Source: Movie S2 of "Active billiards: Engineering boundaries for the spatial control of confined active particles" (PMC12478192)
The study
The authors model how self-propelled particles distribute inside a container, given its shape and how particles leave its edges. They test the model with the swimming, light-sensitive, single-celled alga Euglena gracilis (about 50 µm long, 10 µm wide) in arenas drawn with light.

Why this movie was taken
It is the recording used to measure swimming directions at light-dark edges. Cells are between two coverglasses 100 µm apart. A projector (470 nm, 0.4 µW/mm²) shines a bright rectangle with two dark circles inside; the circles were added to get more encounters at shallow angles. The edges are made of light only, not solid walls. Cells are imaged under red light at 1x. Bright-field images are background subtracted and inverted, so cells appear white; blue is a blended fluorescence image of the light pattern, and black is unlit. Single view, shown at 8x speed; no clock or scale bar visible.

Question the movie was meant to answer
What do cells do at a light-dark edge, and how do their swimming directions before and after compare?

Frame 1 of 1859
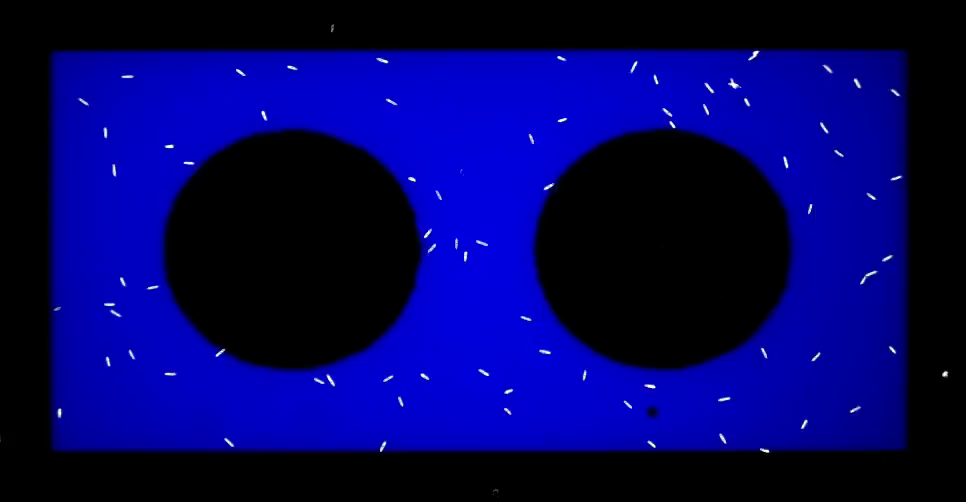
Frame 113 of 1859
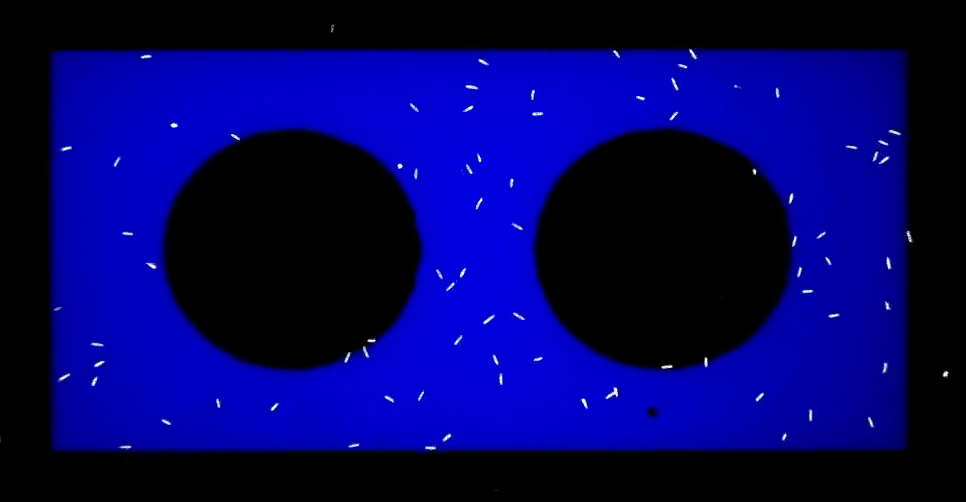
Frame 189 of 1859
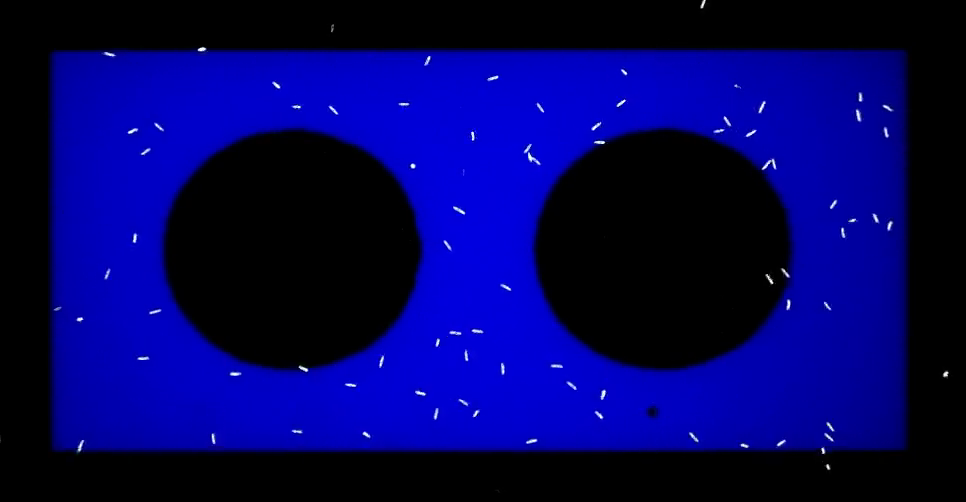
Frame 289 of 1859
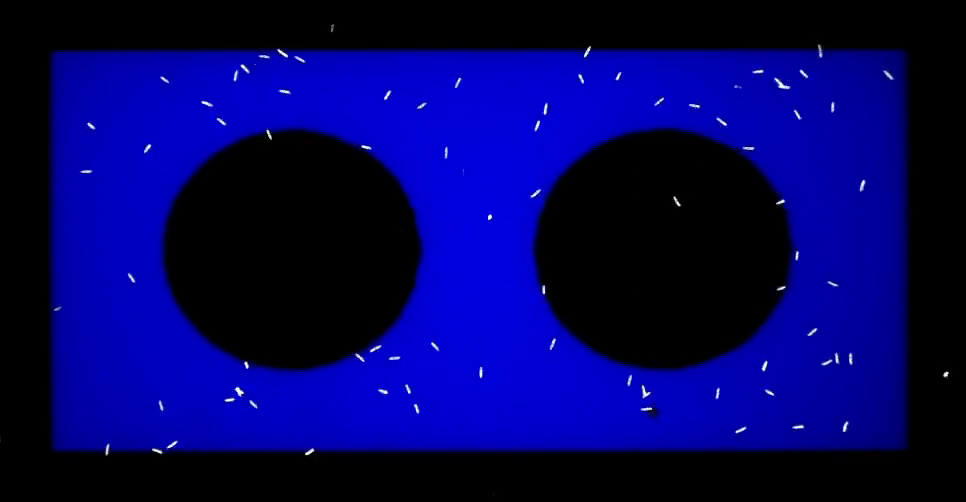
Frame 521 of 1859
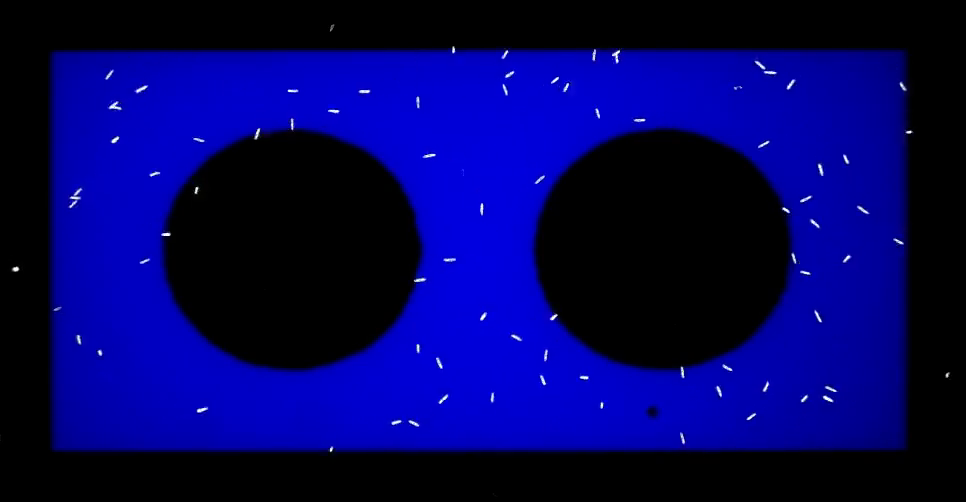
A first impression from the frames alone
Cells leave an edge with a distribution that looks cosine-like rather than uniform. The earlier tracking of 414 encounters found incoming and outgoing headings unrelated (rank correlation 0.03), with about half of outgoing headings within 30° of straight back into the light. The summary called this what a randomising turn would give, but a heading drawn uniformly over the lit half-plane would put only one third within 30°. A cosine (Lambert/Knudsen) law puts exactly one half there. By established billiard theory, memoryless cosine re-emission with straight swimming keeps density and headings uniform whatever the arena shape. That would fit cells spreading through all lit parts and crowds dispersing. The cause is inferred: near-grazing cells may touch the edge again and be turned again within one counted encounter, or cells may keep turning until their front end is well inside the light.

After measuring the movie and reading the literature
Swimming algae leave light edges by near-cosine law
When Euglena turn back at the edge of a lit area, their new directions cluster around straight back into the light, close to or somewhat more tightly than the classic cosine law, as the source paper already reports from the same kind of recording.

Euglena kept inside a lit patch turn when they reach the dark. The first reader proposed that they leave the edge with a cosine-like spread of directions rather than an even one. That is right, and the source paper reports it from the same arena.

Two limits come first. Only every fourth frame was available, so very fast repeat touches cannot be tested. No turning mechanism I simulated reproduced the measured law, so its cause stays open.

In Movie S2, 614 of 1,154 outgoing headings lie within 30 degrees of straight back into the light, and a cos^n fit gives n=1.20 with a track-level range of 1.04-1.35. An even spread is excluded under every end point tried, including ending at the edge itself, which was the reader's own refutation test. Simulated even emission passed through the same analysis gives n near 0.1. Movies S3 (n=1.19, 922 encounters) and S4 (n=1.44, 3,486) agree.

The law is not exactly cosine. S2 departs slightly (p=0.006), S4 strongly, and S2 cells that enter the dark give 1.68, although that value falls to 1.2-1.4 with other end points. Nor is it perfectly memoryless: S2 cells arriving at grazing angles keep some direction, weakly so in S4.

The density consequence holds roughly. In S2, density is flat from 8 to 64 px off the edge and headings are isotropic, but density reaches 1.14 farthest from edges and has a left-right gradient. In S4 cells pile up towards one end, which exact cosine emission would not allow.

The reader's first cause fails: more than one approach occurs in 25 of 1,106 S2 encounters, and single-approach encounters alone give 1.30. The second, turning until well lit, did not reach the measured exponent in unfitted toy models and is neither shown nor excluded. A general caution is that imaginary lines in open light also yield n=0.7-1.05: a near-uniform, isotropic population implies near-cosine crossing.

The paper states a nearly Lambertian law, fits alpha=1.7, plots the cosine curve in Fig. 4B and the weak memory in Fig. 4C, and derives uniform density from cosine scattering. A possible dependence on penetration depth remains, absent in S3 and probably geometric. The finding is confirmed and already published.

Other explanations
1. Line-crossing (flux) effect as the whole story, 15%. FOR: imaginary lines in open light give n=0.73-1.05 and incoming headings at the edges are near cosine too; a near-isotropic, near-uniform population implies near-cosine exit. AGAINST: the measurement does not force it (simulated uniform emission gives 0.12) and it does not give the steeper values in S4 or dark-entering S2 cells.
2. Repeat touching inside one encounter as the cause, 5%. AGAINST: more than one approach in only 25 of 1,106 (S2), 64 of 811 (S3) and 169 of 3,225 (S4); single-approach encounters alone give 1.30, 1.09 and 1.57. Toy redraw or spin models that may re-trigger give only 0.2-0.3 at D=8. Limit: sampling steps of about one cell length hide faster repeats.
3. Turning continues until the front is well lit, 35%. The four soft-edge toy runs reach only 0.1-0.5 at D=8 and overfill the edge, which is against these versions; parameters were not fitted, so not excluded.
4. Tracking artefact or curved exits, 3%. AGAINST: 986 straight exits give 1.18±0.08.

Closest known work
PMC12478192 (source, opened): same arena and movie, same cosine comparison, same density argument. Differs in exponent (1.7 against 1.2 pooled here). Nothing in the first reader's finding is left as new.
PMC11588070 (passages opened): Euglena switches flagellar beat between swimming and turning after light steps; a mechanism for the turn; no exit-angle law in the passages read.
PMC5325543 (passages opened): responses to strong blue light including a checkerboard; turning types, no exit-angle law in the passages read.
PMC9986316 (passages opened): Euglena in a red circle inside white light; reports no distinct orbits near the boundary.
PMC9586295 (search opening only): sharp turns of another alga near solid walls.

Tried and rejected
Could not be run: full frame rate (every 4th frame kept), so fast repeat touches are untested. Not run: fitting the toy models' parameters, repeating the paper's trajectory filter, fitting theta0 (mean outgoing angle here -2.9±1.1 deg in S2 but +1.3±0.6 in S4).
Rejected: uniform exit; repeat touching as main cause; end-point, straightness and time dependence as the source of the excess. Toy models of isotropic redraw, spin and soft-edge stopping did not reproduce the measured exponent, so no turning mechanism is supported. An early idea that the S2 left-right density gradient follows light level is not supported: the dimmest right end is not sparse.

